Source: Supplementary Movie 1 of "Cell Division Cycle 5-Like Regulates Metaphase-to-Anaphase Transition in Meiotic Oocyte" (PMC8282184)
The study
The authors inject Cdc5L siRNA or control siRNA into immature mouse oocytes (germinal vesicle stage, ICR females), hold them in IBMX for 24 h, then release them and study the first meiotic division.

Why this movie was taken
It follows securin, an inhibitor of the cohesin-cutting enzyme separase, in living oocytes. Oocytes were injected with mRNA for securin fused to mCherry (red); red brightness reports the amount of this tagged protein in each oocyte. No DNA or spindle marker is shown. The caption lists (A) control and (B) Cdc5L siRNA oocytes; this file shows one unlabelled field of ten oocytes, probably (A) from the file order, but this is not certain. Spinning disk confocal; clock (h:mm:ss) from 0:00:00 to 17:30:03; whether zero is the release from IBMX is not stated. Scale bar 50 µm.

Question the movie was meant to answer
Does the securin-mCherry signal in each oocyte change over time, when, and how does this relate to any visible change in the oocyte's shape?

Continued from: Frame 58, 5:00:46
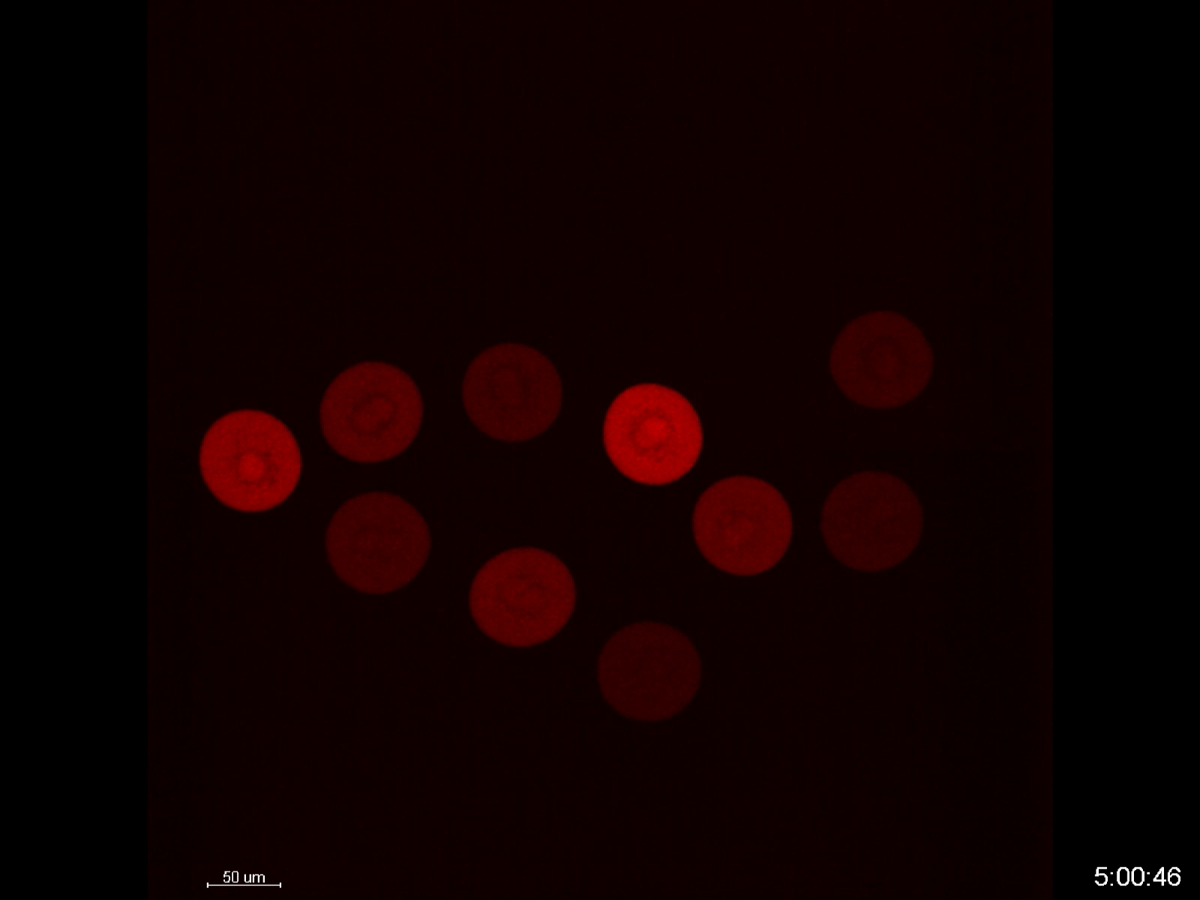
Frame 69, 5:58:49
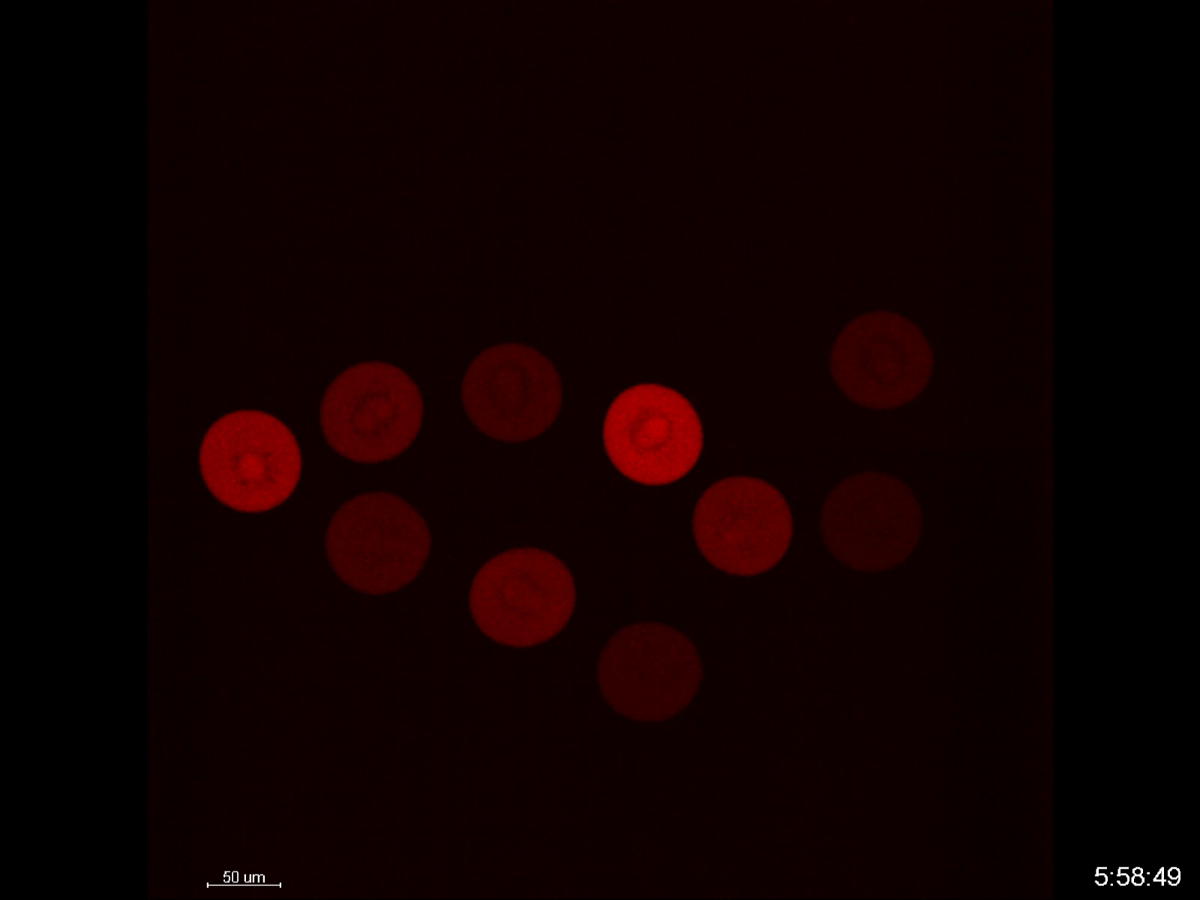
The early oocyte's securin loss is now sustained. In the weakly expressing cell I singled out, securin-mCherry keeps falling through the hour, leaving it clearly the faintest of the ten and well below a similarly weak oocyte it roughly matched at the start. A decline this steady and confined to one cell strengthens the case that APC/C-Cdc20 is destroying securin faster than the mRNA replaces it. The cell is still round with no polar body, so the fall has run for over an hour without visible division. Its separase may be partly restrained by remaining securin or by cyclin B1-Cdk1, neither of which can be judged here.

The other nine remain undivided, with at most slight dimming. In the brightest oocyte, the securin-rich centre becomes a tilted oval inside a nearly complete dim rim, as expected if the spindle elongates or turns into the optical section with organelles packed around it. That cell therefore still looks arrested before anaphase.

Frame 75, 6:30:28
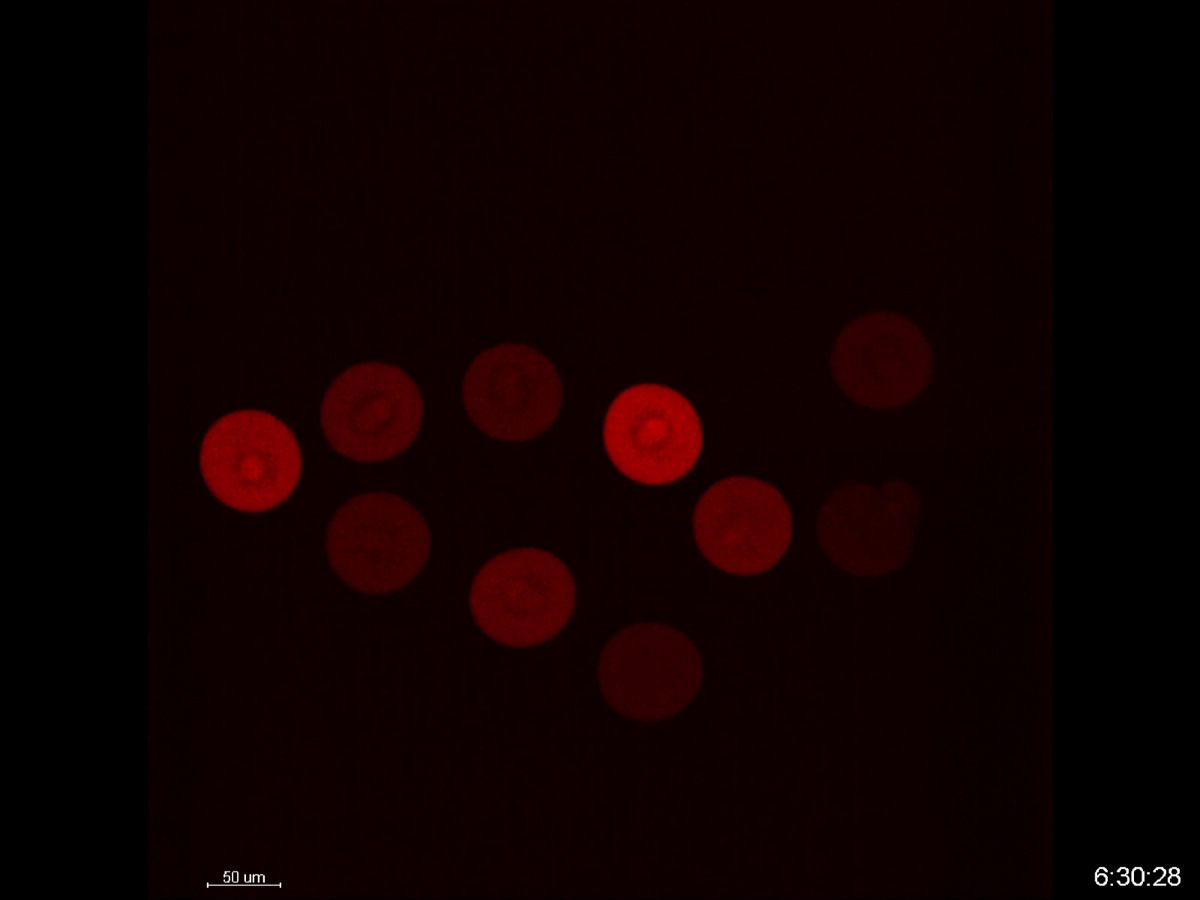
The early oocyte is now dividing: the weakly expressing cell that lost securin first is pinching off what looks like its first polar body. By about 6:04 it is no longer round and bulges at one side, and by 6:30 notches cut in on both flanks of the bulge, setting off a small bud; compression limits this timing to about half an hour. Its securin-mCherry began to fall between about 4:00 and 4:30 and is down to roughly two-fifths of its start when the bulge appears, so destruction leads the shape change by about one and a half to two hours.

That order fits APC/C-Cdc20 destroying securin, and presumably cyclin B1, before anaphase and cytokinesis. In mouse oocytes the cortex bulges as the anaphase spindle is driven into it (PMC6168559), then an actomyosin ring constricts around the spindle midzone. Chromosome separation itself is not visible here, and the bud is still attached.

The next cell is also tipping. The faint oocyte at the edge of the group loses about a sixth of its securin in this half hour while still round, and the weaker cells elsewhere dim by only a few per cent. The brightest keep their securin-rich centres, so they still appear to be before anaphase.

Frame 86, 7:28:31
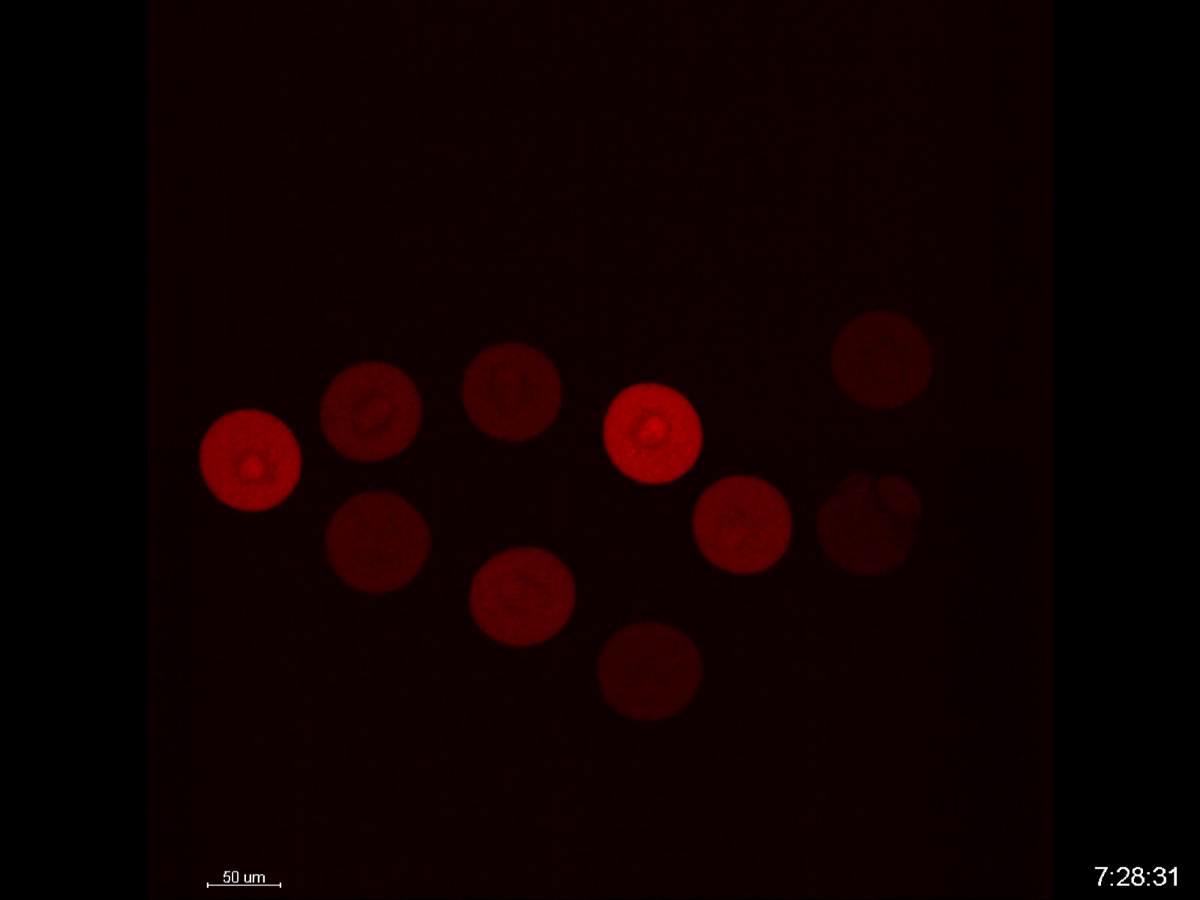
The early oocyte is completing its asymmetric division. Its bud has rounded up by about 7:02 into a distinct small sphere, with a deep cleft between it and the large cell, as expected once an actomyosin ring has closed to a narrow neck. A thin bridge could still join the two, since abscission cannot be resolved here. The oocyte's cortex also swells into a low shoulder beside the cleft, probably from uneven cortical tension after furrowing.

Securin-mCherry is levelling off in this cell at about 30% of its start, so destruction may have slowed to match synthesis from the mRNA; securin and cyclin B1 normally reaccumulate on the way to metaphase II (PMC12436617), but no rise is seen yet. The polar body looks marginally brighter than the oocyte, which could reflect fewer excluding organelles or focal position.

Securin destruction is spreading. The faint oocyte at the edge of the group falls to about two-thirds of its start, and the moderately bright cell with the tilted oval to nearly three-quarters, both still round. Several others have begun to slip by a few per cent. The two brightest fall only slightly and retain their presumed spindle regions, so the oocytes are following the same course out of step with one another.

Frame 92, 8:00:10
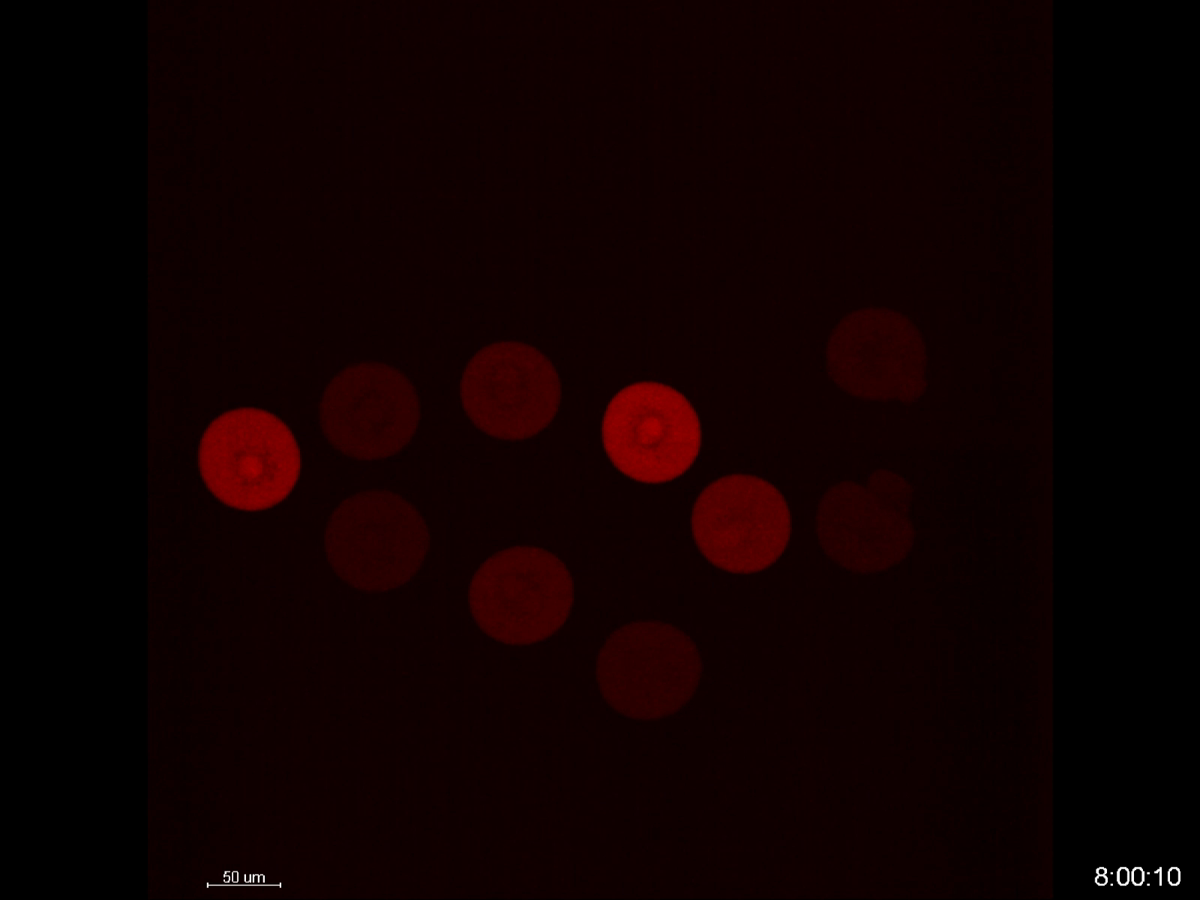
A second oocyte is now dividing, and several others are moving into rapid securin destruction. The faint cell at the edge of the group, next to the first divider, bulges on one side by about 7:33 and by 8:00 has a small bud set off by a notch. Its securin had fallen from near its starting level to about 60% over the two hours before the bulge, so it repeats the first cell's order and pace, as expected if APC/C-Cdc20 activity precedes anaphase cortical bulging and ring constriction.

The moderately bright oocyte with the tilted oval centre loses about half its remaining securin and its oval fades. The weak cell below it loses over two-fifths, and the other cell with an elongated centre about a third. The faint lowest cell and the brightest oocyte have each lost roughly a seventh, the other strong expresser less, and one weak oocyte next to the brightest hardly changes. Such unequal losses under the same illumination point to APC/C-Cdc20 rising at different times in different cells; all of these remain round.

In the first divider, the low shoulder smooths out and the polar body stays distinct, with no further securin loss.

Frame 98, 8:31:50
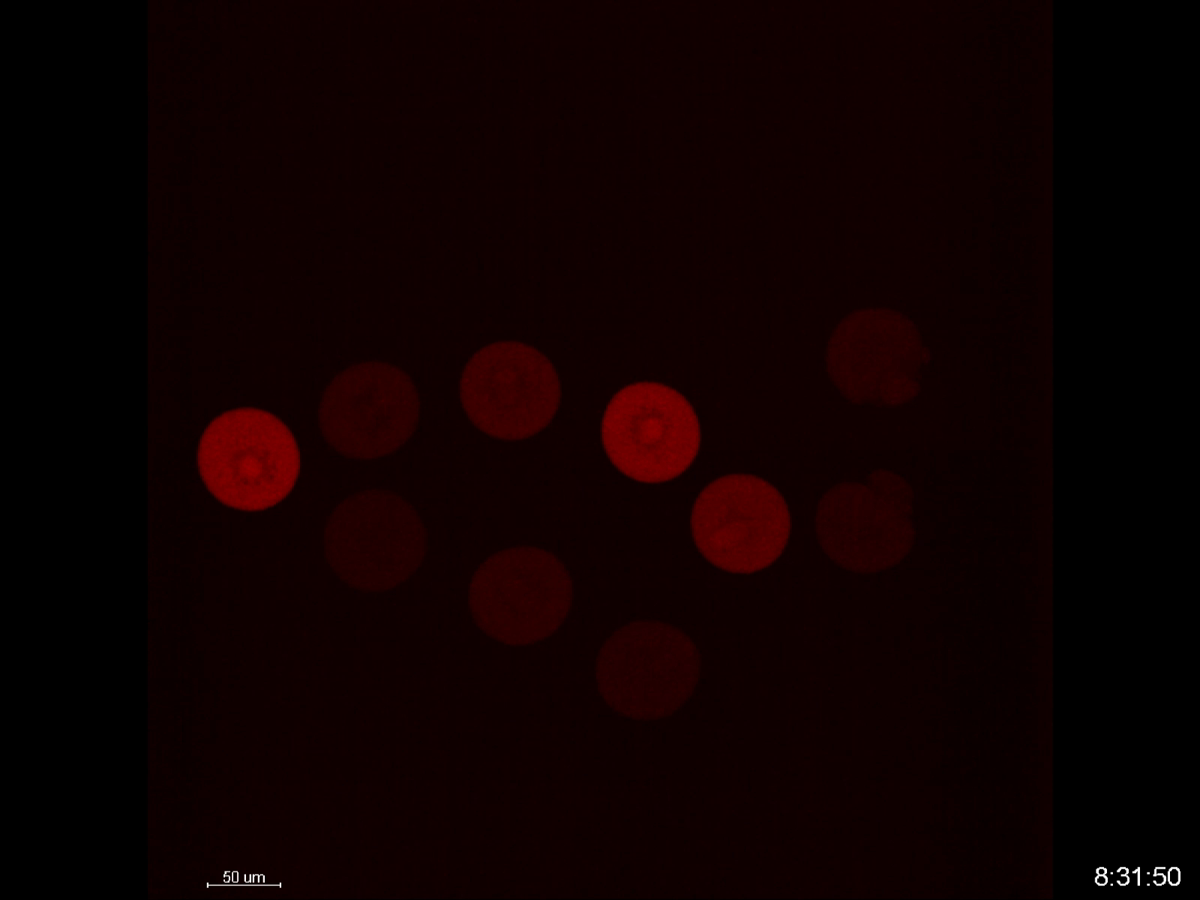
More oocytes are shifting from securin balance to net destruction, while the second divider finishes shaping its polar body. The moderately bright undivided cell in the lower row loses two-fifths of its remaining securin-mCherry and now holds about a third of its start, the weak cell near it and the lowest cell each lose over a quarter, and the brightest oocyte drops to about 60% of its start. The other strong expresser loses only a few per cent, so bleaching cannot be the cause. Rising APC/C-Cdc20 activity probably outpaces synthesis in the falling cells, yet all remain round.

In the second divider, the bud rounds up and its notch deepens, as expected when an actomyosin ring narrows the neck. A small extra protrusion appears beside it, possibly from uneven cortical tension.

The moderately bright cell beside the first divider shows a clearer slanted, securin-rich band, probably its spindle region. The band now lies about 17 µm from the cell's centre, against about 10 µm three and a half hours ago, and always on the same side. That is the first good sign of spindle migration toward the cortex in this field, while securin in this cell is still nearly 90% of its start. The two brightest keep their rimmed centres near the middle.

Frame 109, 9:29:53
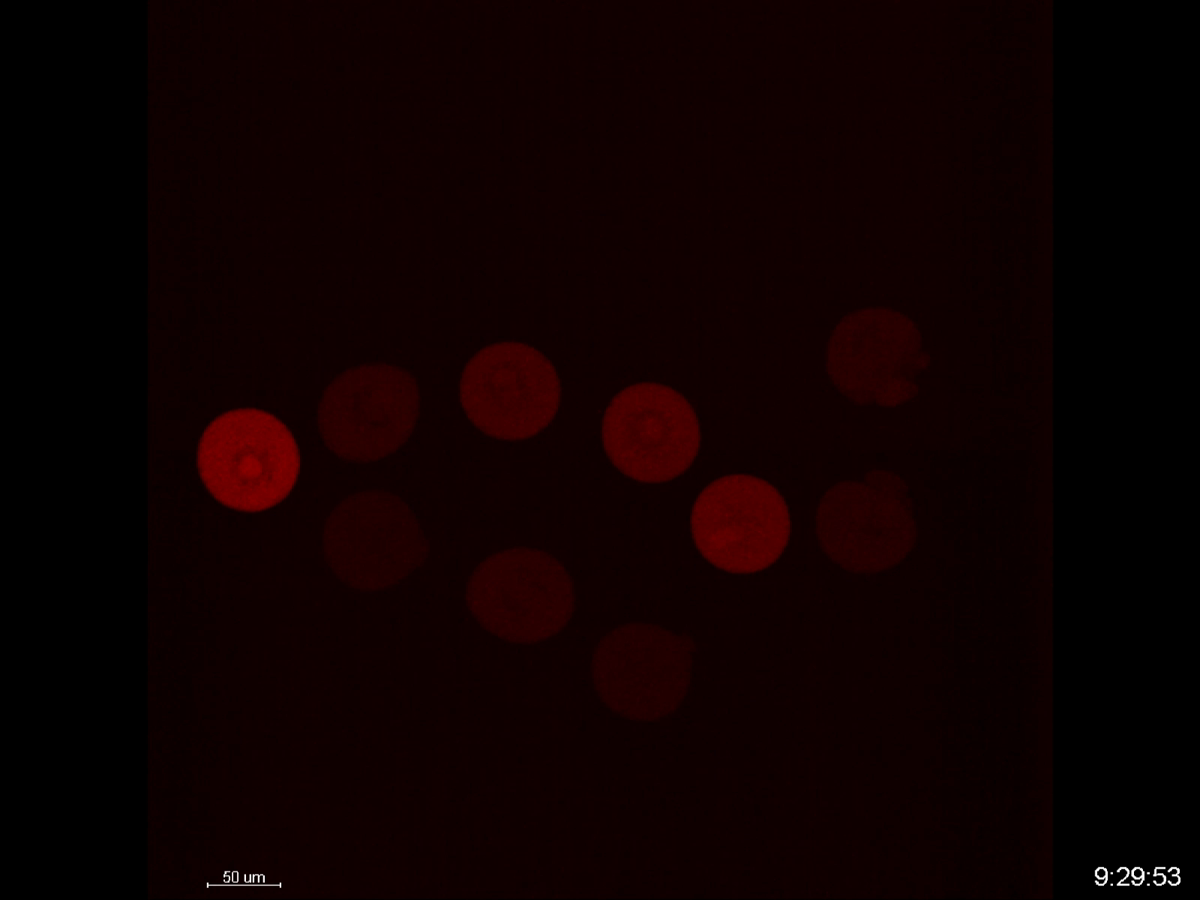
Four more oocytes are leaving the round, undivided state, and the initially brightest oocyte is destroying securin fast. The lower-row cell is now oval. The weak cell at the far end of the group has a small bulge, the formerly moderately bright cell above it is lopsided, and the lowest cell carries a small lateral bud. These are probably early cortical bulging over anaphase spindles, with the bud furthest along. All four had already lost much of their securin: the first three hold about 30% of their start and the lowest about half, so its loss again precedes the shape change, here by roughly one to two hours.

The initially brightest oocyte, near the slanted-band cell, falls by a further two-fifths to about a third of its start while its similarly bright counterpart loses only a few per cent. APC/C-Cdc20 has probably become highly active in the first cell alone. It stays round with its rimmed centre in place. The slanted band stays well off-centre, so its cell is probably still in metaphase with the spindle near the cortex. These shifts appear in a single half-hourly step, so their simultaneity is unreliable.

The dividing cells include both weak and moderate expressers, and one weak oocyte has hardly lost any securin, so dose alone does not set the order.

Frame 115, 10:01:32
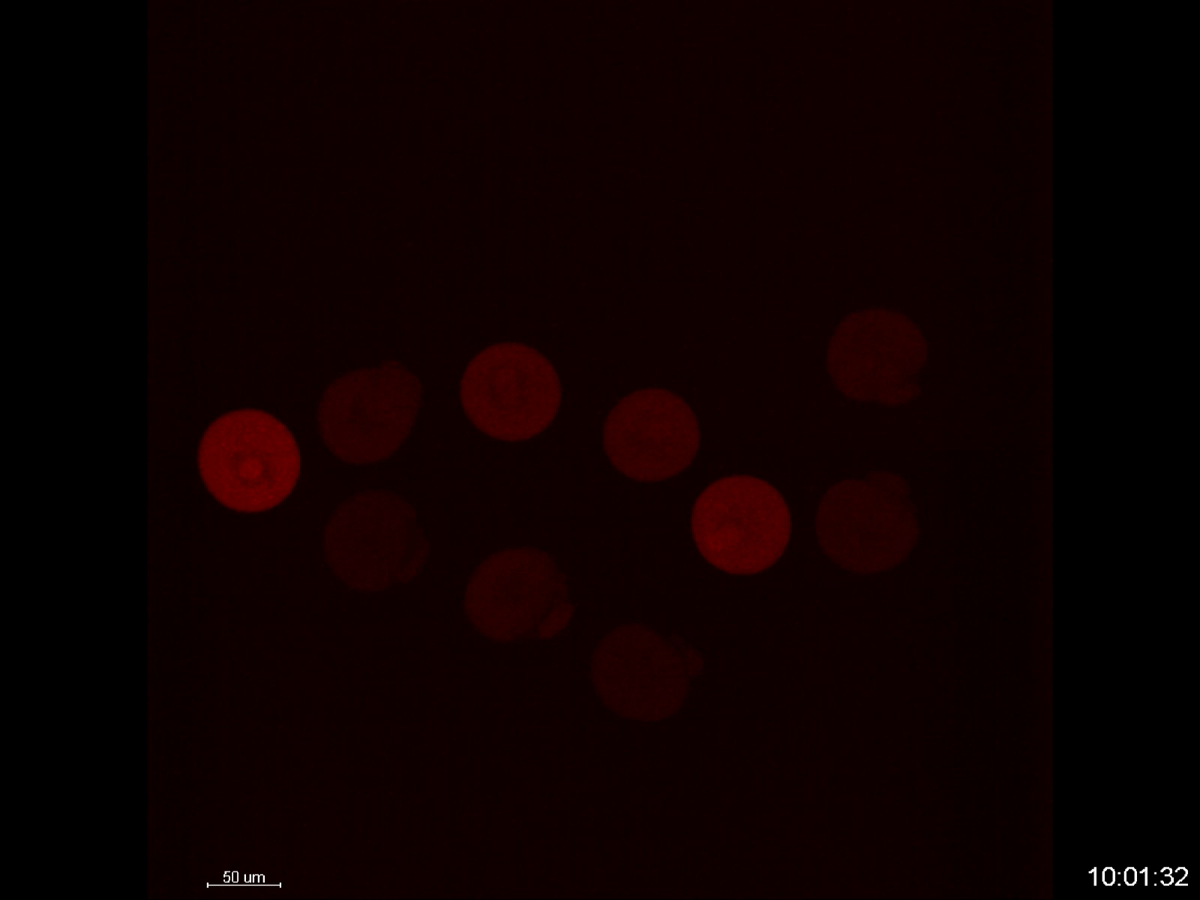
Four oocytes are advancing through polar body formation together. The lowest cell's bud now stands clear beyond a deep notch, the weak far-end cell's bulge is set off as a small cap from about 9:35, and the lower-row cell goes from oval to pointed to carrying a notched bud by 10:01. The formerly moderately bright cell above the far-end one is furthest behind, with a swollen shoulder and no clear cleft. This is what cortical bulging followed by actomyosin constriction would produce, and securin-mCherry was already low in all four.

The initially brightest oocyte falls to about a quarter of its starting securin and its rimmed centre fades. It stays round, but its outline in this optical section shrinks by nearly a tenth, so it may be starting to change shape above or below the plane, or drifting in focus. The other strong expresser, now the brightest, has begun its own decline, losing about a fifth while keeping its rimmed centre. The slanted-band cell dims by about a tenth, and its band now lies about 20 µm off-centre, close to the cortex.

The still-round cells hold the most securin because they have destroyed least; one of them began as a weak expresser, so this is timing rather than dose. In the second divider, the extra protrusion is no longer distinct, probably having retracted or left focus.

